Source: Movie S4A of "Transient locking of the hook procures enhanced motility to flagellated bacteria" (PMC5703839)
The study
The authors film fluorescently labelled flagellar filaments of bacteria swimming in restrictive media (soft agar and a liquid crystal) to learn how the filament and cell behave when the flagellar motor changes its direction of rotation.

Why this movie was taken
It is one of the example recordings of Salmonella strain EM800, which has a single flagellum, in a lyotropic liquid crystal (about 12 wt% DSCG in buffer) that confines swimming to one line. A cysteine in the filament protein FliC carries an Alexa Fluor maleimide dye, shown green. Single panel, widefield fluorescence, 100x oil objective, 2 ms exposure, 30-40 frames per second; printed clock 0.00 to 5.67 s. The circle with an arrowhead at top left is not explained in the text; it probably marks rotation direction, which the authors infer from filament shape (normal: counterclockwise; curly or semi-coiled: clockwise). No scale is given for the movie.

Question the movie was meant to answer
When the motor changes rotation direction, what happens, if anything, to the filament's shape and position and to the cell's movement?

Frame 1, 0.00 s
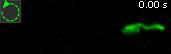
This Salmonella cell swims with one flagellum: a rotary motor in the envelope, driven by ion flow through its stators, turns a flexible hook and a long helical filament built from thousands of FliC subunits. Only the dye on FliC's cysteine is meant to report here, so the cell body should show weakly, through stray labelling, or not at all. From other work, counterclockwise rotation keeps the filament in its left-handed normal form, which pushes the body ahead of it. When CheY-P binds the motor and switches it to clockwise, the reversed torque can flip FliC subunits into another packing, giving right-handed semi-coiled or curly helices. The liquid crystal confines swimming to its alignment axis, so the experiment can ask whether a switch merely reverses travel or also reshapes and relocates the filament.

At the start, a slender, gently wavy filament lies along this axis, extending from a broader, hazier region. The long, shallow wave best fits the normal form, and the marker appears to indicate counterclockwise rotation. The broad region is probably the weakly labelled body with the filament trailing behind it, although filament coiled around or beside the body could look similar. A single frame cannot show rotation or swimming direction; if this reading is right, the cell should advance broad end first.

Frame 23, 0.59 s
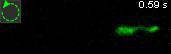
The flagellum is acting as a pusher, but its motor seems to run and then stop. The cell advances broad end first by about a third of a body length in 0.59 s, with the filament trailing, which fits the earlier reading of that end as the body. Nearly all of this gain comes by 0.32 s. Over that time the filament's crests step from body toward tip and the same view returns about every 0.11 s, as expected if a helix turning about nine times a second sends a thrust-producing wave backward, unless it turns faster and is aliased.

From about 0.35 to 0.54 s the wave almost freezes and the body stops with it, if anything slipping back slightly. Travel and wave restart together by 0.57 s. Because they halt together, the motor probably pauses or slows, rather than thrust being lost to slip in the liquid crystal; a brief unsuccessful reversal or a local snag could also do it. The filament keeps its length and long wave throughout, so there is no sign that FliC subunits have repacked. The wave's direction of travel fits pushing, but does not by itself give handedness or rotation sense.

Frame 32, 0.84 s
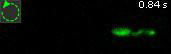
The motor is driving the filament as a pusher again, with no sign of a switch: body and trailing tip both advance broad end first by about a fifth of a body length in 0.25 s. Because they move together, the filament is neither being drawn toward the body nor wrapping around it.

The filament's crest steps from body toward tip and each view recurs about every 0.11 s, as it did before the pause. Wave and travel have thus resumed together, which supports a real turning helix of about nine turns per second, although a faster one sampled every 27 ms could look the same. Stretches next to the body fade and return, probably as parts of the helix leave the thin focal plane, so this is not filament loss. The wave keeps its length, so the FliC lattice appears to remain in the normal state, consistent with counterclockwise torque and the unchanged marker. Travel slows over the last tenth of a second.

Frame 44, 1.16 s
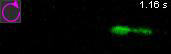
The motor has probably just switched to clockwise after a pause, and the filament may be starting to change form. The authors' marker reverses at 1.13 s, but because they infer direction from filament shape, it is not independent proof. From about 0.86 s the filament's wave stops stepping toward the tip, falls back by roughly a third of a turn and then almost freezes, while the body stays put or slips back by about a twentieth of its length. A motor that stops, or briefly turns the other way, would do this; the stretched hook and filament could also recoil.

Until 1.11 s the filament keeps its long, smooth wave; at 1.16 s it looks straighter and beaded, as if its turns were tighter. That would fit reversed torque starting to flip FliC subunits into a right-handed packing, although one blurred side view could mislead. From about 1.1 s the body begins to creep forward again and the tip moves in faster than the body does, so the visible filament starts to shorten. It still extends behind the body, with no visible wrapping.

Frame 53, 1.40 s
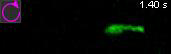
The filament now probably turns clockwise in a tighter, right-handed form, so the cell keeps going the same way instead of backing up. Clockwise torque on a left-handed normal helix should pull the body backward, whereas a right-handed helix turned clockwise pushes it forward. The body advances broad end first by roughly a third of its length by 1.40 s, faster than before, and the filament still trails.

The tip advances about half as far again as the body, so the distance from body to tip falls to about a tenth below its earlier value, well outside its usual frame-to-frame scatter. This is a contraction of the helix along its axis, as expected when FliC repacks into a more tightly coiled form, and it shows in length as well as in shape. The beading noted at 1.16 s recurs at 1.19 s, and by 1.35 s the filament shows two short oblique segments about half a body length apart, where it previously made one long wave of much larger sideways amplitude. The narrow, short-pitched wave fits the curly form best, although handedness is not visible. A motor still turning counterclockwise would explain the direction of travel, but not the shorter filament. There is no visible wrapping.

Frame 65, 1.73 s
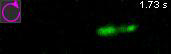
The cell keeps advancing body first on what is probably a clockwise-turning, right-handed filament, so the new state looks like sustained propulsion rather than a brief disturbance. The body moves a further two fifths or so of its length in 0.33 s, without pauses and faster than before the marker reversed. A repacked filament could therefore let the cell pass through a motor switch without backing up.

The filament alternates between two views from one frame to the next: a flatter one, and one with a bright, oblique distal segment, as at 1.73 s. Each returns every second frame, about 54 ms apart, while the body does not alternate, so the helix probably turns about 18 times a second, roughly twice the earlier apparent rate, unless a faster rotation is aliased. The stretch next to the body has dimmed, probably because part of the helix has left focus. The filament still lies within a narrow envelope, which fits curly better than the wider semi-coiled form. Its axial length stays at the new, shorter value, so contraction is complete and held. The whole filament now sits off toward one flank of the tilted body, with no sign of wrapping.

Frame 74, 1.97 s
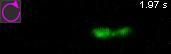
The cell keeps swimming body first with its filament behind, probably still pushed by clockwise rotation of a right-handed helix. The body advances about a quarter of its length in 0.24 s, steadily and at nearly the same pace as before. Neither motor stalling nor backing up is apparent, so the reshaped filament seems to deliver thrust stably against the liquid crystal's drag.

The filament's side view keeps changing: one even segment at 1.81 s, two short segments at 1.94 s, then a single oblique stretch running from the body to the tip at 1.97 s. The paired segments recall the short wave that suggested curly, but the last view is also compatible with a longer wave, so identifying the form still leans on the marker. These changes most likely reflect different rotational phases and focus rather than repeated FliC repacking. The tip closes on the body only marginally, within its flicker, with no visible wrapping.

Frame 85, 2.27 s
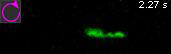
The cell keeps swimming body first with its filament behind, still most simply explained by clockwise rotation of a right-handed helix. The body advances about two fifths of its length in 0.30 s, steadily and at much the same pace as before or slightly faster. The distance from body to tip stays at its shortened value, give or take flicker.

The filament swings across the swimming axis, from one flank of the body at 1.97 s to the other by 2.27 s, and the body tilts with it. The stretch near the body crosses first and the tip about a quarter of a second later. Between about 2.05 and 2.24 s a brighter strip along the flank the filament has swung to runs into it. The body must counter-rotate against the filament's torque, so a motor seated off the pole could be carried around, with its filament base lying along the flank. A tilted, wobbling body with uneven labelling could look similar, and no progressive wrapping is seen.

Within the filament, two small crests less than half a body length apart appear at 2.27 s. This again favours the short wave of the curly form and weakens the longer-wave alternative left open at 1.97 s, though handedness remains unresolved.

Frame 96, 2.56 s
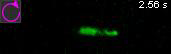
The flagellum keeps pushing the cell body first, most simply by clockwise rotation of a curly filament, with no sign of a second switch. The body covers a little over a third of its length in 0.29 s, without a pause and at the same pace as in the previous interval. The tip follows, so the filament keeps its shortened length and still trails.

The filament's two crests at 2.27 s give way to a trough flanked by crests by 2.56 s, about half a body length apart in both views, and similar views return every second frame. Such phase changes with unchanged spacing fit a turning helix whose FliC packing is stable. If the body is about 2 µm long, typical for *Salmonella*, the pitch is near 1 µm. In *E. coli*, curly filaments measured about 1.3 µm in pitch and normal ones 2.5 to 3.0 µm (PMC7522084), so curly is the closer match.

The filament reaches its greatest offset toward one flank at about 2.38 s and then begins to return. The bright strip along that flank fades, so its reading as a filament base remains unproven.

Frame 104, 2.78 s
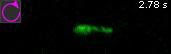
The cell keeps swimming body first on what is most simply a clockwise-turning curly filament, and the motor shows no sign of switching back. Body and tip advance together by a little over a quarter of a body length in 0.22 s, close to the recent pace. The filament is therefore not shortening or being drawn toward the cell.

From 2.59 s the filament repeatedly appears as two short segments slanting the same way, about half a body length apart, matching the earlier spacing. This strengthens the case for stable FliC packing with a short pitch. The shared slant probably arises because only one face of each helical turn lies in focus. Such a slant could reveal handedness, but not without knowing which face is sharp and whether the image is mirrored. Sampling the turning helix at similar phases could also contribute.

The body looks broader and more diffuse by 2.78 s, probably from wobble or a slight focus change, with no visible wrapping.

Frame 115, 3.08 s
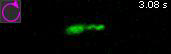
The flagellum keeps pushing the cell body first, still most simply by clockwise rotation of a curly filament, with no sign of the motor switching back. Body and tip each advance by a little over two fifths of a body length in 0.30 s, fairly steadily and at a pace slightly above the last interval. This matched travel means that the filament is carried along as a trailing propeller, neither shortening further nor wrapping.

The filament's small crests recur about half a body length apart, including at 3.08 s, so its FliC packing still looks stable.

The filament has swung back across the swimming axis, and between 2.89 and 2.97 s it runs smoothly into the edge of the body opposite the one it joined at about 2.1 s. The body now tilts the other way as well. An off-pole filament base carried around by body counter-rotation would appear first on one flank and then on the other, as here, so this strengthens that idea. Wobble of the whole cell, driven by off-axis thrust, probably goes with it and could produce much of the swing by itself.

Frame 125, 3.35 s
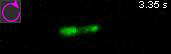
The motor still drives the cell body first, most simply by clockwise rotation of a curly filament, with no sign of a switch back. Body and tip each advance by roughly a third of a body length in 0.27 s, a little slower than in the previous interval. The filament therefore keeps its place as a trailing propeller, without progressive shortening or wrapping.

The filament's two small crests persist until about 3.13 s, then give way to a single distal crest and finally an oblique, bright distal segment with a dim stretch next to the body. Rotation carrying parts of the helix out of focus probably explains this. These later, blurred views give no reliable pitch, so they neither strengthen nor contradict the curly assignment.

The body, oblique at 3.08 s, lies closer to the travel axis by 3.35 s, supporting the view that its tilt was temporary wobble rather than a lasting reorientation.

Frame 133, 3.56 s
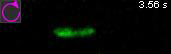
The flagellum is still pushing the cell body first, with no sign that the motor has switched back, and clockwise rotation of a curly filament remains the simplest reading. Body and tip each advance by a little over a quarter of a body length in 0.21 s, at about the same pace as in the last interval, so the filament is not shortening.

The filament's two kinds of view continue: in some frames a bright distal part stands apart from a dim stretch beside the body, and in others the filament is fainter and more even, as at 3.56 s, when it runs continuously from the body in a shallow trough. The dim stretch was therefore probably a turn out of focus, not missing or unlabelled FliC. The smooth view shows no clear short wave, but with travel and axial length unchanged, blur or rotational phase explains it more readily than a new repacking.

The filament is also swinging back from the flank it occupied toward the swimming axis, and the body's tilt eases with it, as expected if the cell continues to roll or wobble. There is still no visible wrapping.

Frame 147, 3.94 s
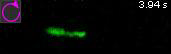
The flagellum keeps pushing the cell body first, most simply by clockwise rotation of a curly filament, and the motor shows no sign of switching back. Body and tip each advance by almost half a body length in 0.38 s, at much the same pace as in the last interval. The body lags only briefly, for less than a tenth of a second around 3.75 s, while the filament keeps turning, so this is not a stop like those before the first switch.

The short wave is clear again: by 3.70 s the filament shows short segments slanting the same way, a little under half a body length apart, and similar small crests remain at 3.89 s. The smooth view at 3.56 s was therefore probably blur or rotational phase, not FliC repacking to a longer pitch.

From about 3.65 to 3.86 s the filament continues into a brighter strip along one edge of the body, the same edge as at about 2.1 s and opposite to that at 2.9 s, and it stays offset toward that side through 3.94 s. The same arrangement has returned after about 1.5 s. This regularity supports a body that rolls about two thirds of a turn per second with an off-pole filament base, though a periodic wobble could look similar. The filament still trails, with no progressive wrapping.

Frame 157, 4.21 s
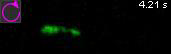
The flagellum keeps pushing the cell body first, most simply by clockwise rotation of a curly filament, with no sign of the motor switching back. Body and tip each advance by about a third of a body length in 0.27 s, at the same pace as in the last interval. The filament is still neither shortening further nor wrapping.

At 4.00 s and again at 4.08 s the filament shows two short segments slanting the same way, about half a body length apart, so its FliC packing still looks stable.

By 4.21 s the stretch next to the body has lost its offset toward one flank and leaves the body near or slightly beyond the midline on the other side, while the distal part still lies toward the first flank. The swing thus again starts at the body and reaches the tip later, as if the turning body leads and the filament follows. Counter-rotation of the body carrying a flank-anchored base around would do this, but wobble of the body could look similar, so the anchoring site stays unresolved.

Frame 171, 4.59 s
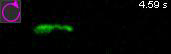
The flagellum keeps pushing the cell body first, most simply by clockwise rotation of a curly filament, with no sign of the motor switching back. Body and tip each advance by a little over a third of a body length in 0.38 s, without a pause but more slowly than in the last interval. The filament is neither shortening further nor wrapping.

The short slanting segments recur from 4.35 to 4.46 s, slightly over half a body length apart, and two small crests with similar spacing remain at 4.59 s, so FliC packing still looks stable.

From 4.54 s the body tilts across the travel axis and the filament again runs smoothly into one edge of it, now the edge opposite to that at about 3.8 s and the same as at about 2.9 s. The filament base has therefore appeared on alternate flanks at fairly regular intervals of roughly 0.8 s. This is what a flank-anchored base carried around by body counter-rotation should show, although the offset and the tilt change together, so a regular wobble alone is not excluded.

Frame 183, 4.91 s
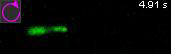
The flagellum keeps pushing the cell body first, most simply by clockwise rotation of a curly filament, with no sign of the motor switching back. Body and tip each advance by about a third of a body length in 0.32 s, steadily and somewhat faster than in the last interval, so the cell has recovered its usual pace and the filament is neither shortening further nor wrapping.

At 4.64 and 4.70 s the filament again shows short turns about half a body length apart, and its views alternate regularly from frame to frame, so its FliC packing and rotation still look stable. By 4.91 s the distal part is bright and the stretch beside the body dim, as in earlier views that later recovered, probably because a turn has left focus.

The body's tilt eases after 4.75 s, yet the filament as a whole moves further toward the flank it joined at 4.54 s before levelling off. The tip again follows the base with a delay, as in the earlier swings, so this is probably the same cycle of body roll or wobble rather than a new displacement of the filament.

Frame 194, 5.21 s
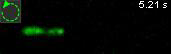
The motor has probably just switched back to counterclockwise, about 4 s after the first switch; the cell's forward swimming has paused and the filament is lengthening. The body advances about a quarter of its length by 5.10 s, then almost stops. The authors' marker reverses at 5.21 s, but it may itself be inferred from filament shape. A pause also preceded the first marker change, so thrust falters around both switches.

Between 5.13 and 5.21 s, with the body almost still, the filament tip moves back, away from the body, by about a tenth of a body length. This is several times the scatter of the curly phase, and it is the opposite of the contraction seen after the first switch. The helix is therefore probably starting to uncoil toward the longer normal form as torque reverses.

Counterclockwise torque on a right-handed curly filament should pull the body backward until FliC repacks into the left-handed normal form. No clear backing up of the body is visible. At 5.21 s two small crests still lie a little under half a body length apart, so the long wave has not yet returned. The filament has swung in to the midline, and it shows no wrapping.

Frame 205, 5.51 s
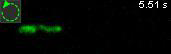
The flagellum has probably returned to its normal form and is again pushing the cell body first under counterclockwise rotation. The body stays almost still until 5.26 s, then advances, for a total of about a fifth of its length by 5.51 s, roughly 60% of the pace in the curly phase. There is no clear backing up or wrapping.

The tip advances only about half as far as the body, so the filament continues to lengthen and by about 5.4 to 5.5 s has recovered its axial length from before the first switch. Shape changes along with length: after a single oblique distal segment at 5.32 to 5.35 s, the filament draws one smooth bend at 5.40 s, and by 5.51 s it runs from a crest near the body into a shallow trough before the tip. This wave is about one body length long, roughly twice the recent spacing, and of larger amplitude. Its crests begin to step steadily toward the tip from about 5.37 s.

Counterclockwise torque has therefore probably driven FliC back into the left-handed packing within roughly 0.3 s. Smooth views appeared briefly within the curly phase too, but never with this greater length. Handedness is still not visible directly.

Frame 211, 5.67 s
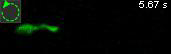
The flagellum pushes the cell body first in its restored normal form, most simply by counterclockwise rotation. The filament shows a smooth wave about one body length long, clearest at 5.59 and 5.62 s, and keeps the longer axial length it had before the first switch, so FliC has probably repacked rather than passed through a blurred curly view. The crest shifts stepwise from body toward tip and views recur every four to five frames. This fits a thrust-producing wave at roughly 8 turns per second, close to the first normal phase, although a faster helix could be aliased.

Body and tip each advance by about a seventh of a body length in 0.16 s, without wrapping. This is roughly two thirds of the curly-phase pace and similar to the moving stretches before the first switch, so the slower travel seems to belong to the normal state rather than to recovery alone, though the stretch is short.

Overall, the movie supports two motor switches that reversibly shortened and reshaped a still-trailing filament, with pauses but no sustained backing up. Rotation direction and handedness remain inferred.

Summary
A rotary motor turns *Salmonella*'s single helical filament, and the liquid crystal confines the resulting thrust to one line. Torque direction can repack FliC and so change the helix. From 0.00 to about 1.1 s the cell moves body first in two bursts, trailing a long-waved filament whose crests run toward the tip about nine times a second, most simply normal and turning counterclockwise. In between, at 0.35 to 0.54 s and again from about 0.86 s, wave and body stop together. The marker reverses at 1.13 s. The filament then contracts: the distance from body to tip falls by about a tenth, and short turns about half a body length apart appear, probably right-handed curly under clockwise rotation. The cell keeps going the same way until about 5.1 s at roughly 1.2 body lengths per second, while the filament swings from flank to flank every 1.5 s or so. During another pause the tip moves back, and the marker reverses at 5.21 s. By 5.5 s length and long wave have both returned, as expected if FliC repacks to normal, and swimming resumes. Net travel is about five and a half body lengths. A handed switch in filament form can explain why reversing the motor did not reverse the cell.

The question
In this cell, the filament probably changes from normal to curly and back, stays behind the body, and the cell pauses around each switch but continues in the same direction. The movie answers this largely. Position and travel are clear: the filament trails at 0.00, 1.73, 3.08, 4.21 and 5.67 s, without wrapping or sustained backing up. A change of form is also well supported, because axial length, wavelength and amplitude all shift together at each marker change and return to their starting values. Handedness and rotation sense are not visible directly, and the marker may itself derive from shape. The same shortening and recovery, with the cell travelling one way, appears in the companion recording S4B. In S4C, after several marker changes, a filament instead collapses onto the body and ends up at the other end, so this outcome is not the only one.

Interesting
1. The cell moves faster in the presumed curly phase: about twice the average of the first 1.1 s, but only about 1.4 times the pace of the moving stretches of that phase. The apparent rotation rate roughly doubles as well, from 8 or 9 to about 18 turns per second, if it is not aliased. A narrower helix may meet less drag, so a motor under heavy load could spin it faster. The speed difference is fairly clear, and S4B shows a similar one; the cause is not. Test by kilohertz imaging of rotation with speed across many switches.

2. The filament's wave freezes when the body stops. This happens once without any marker change, around 0.45 s, and again just before the first one. The motor may pause, or try to reverse and fail, before it switches; a snag in the liquid crystal could also hold filament and body together. The stops are clear, their cause is not. Kilohertz imaging, and mutants locked in one rotation direction or with filaments that cannot change form, would help.

3. During the curly phase the filament joins opposite edges of the body in turn (about 2.1, 2.9, 3.8 and 4.6 s), and the swing reaches the tip about a quarter of a second after the base. Bacterial bodies counter-rotate against their filaments (PMC10866024), so this cell probably rolls about 0.65 times a second with its motor off the pole. The rhythm is clear, the anchoring site only likely, since wobble and uneven labelling look similar. Label the motor and membrane in separate channels, and image in three dimensions.

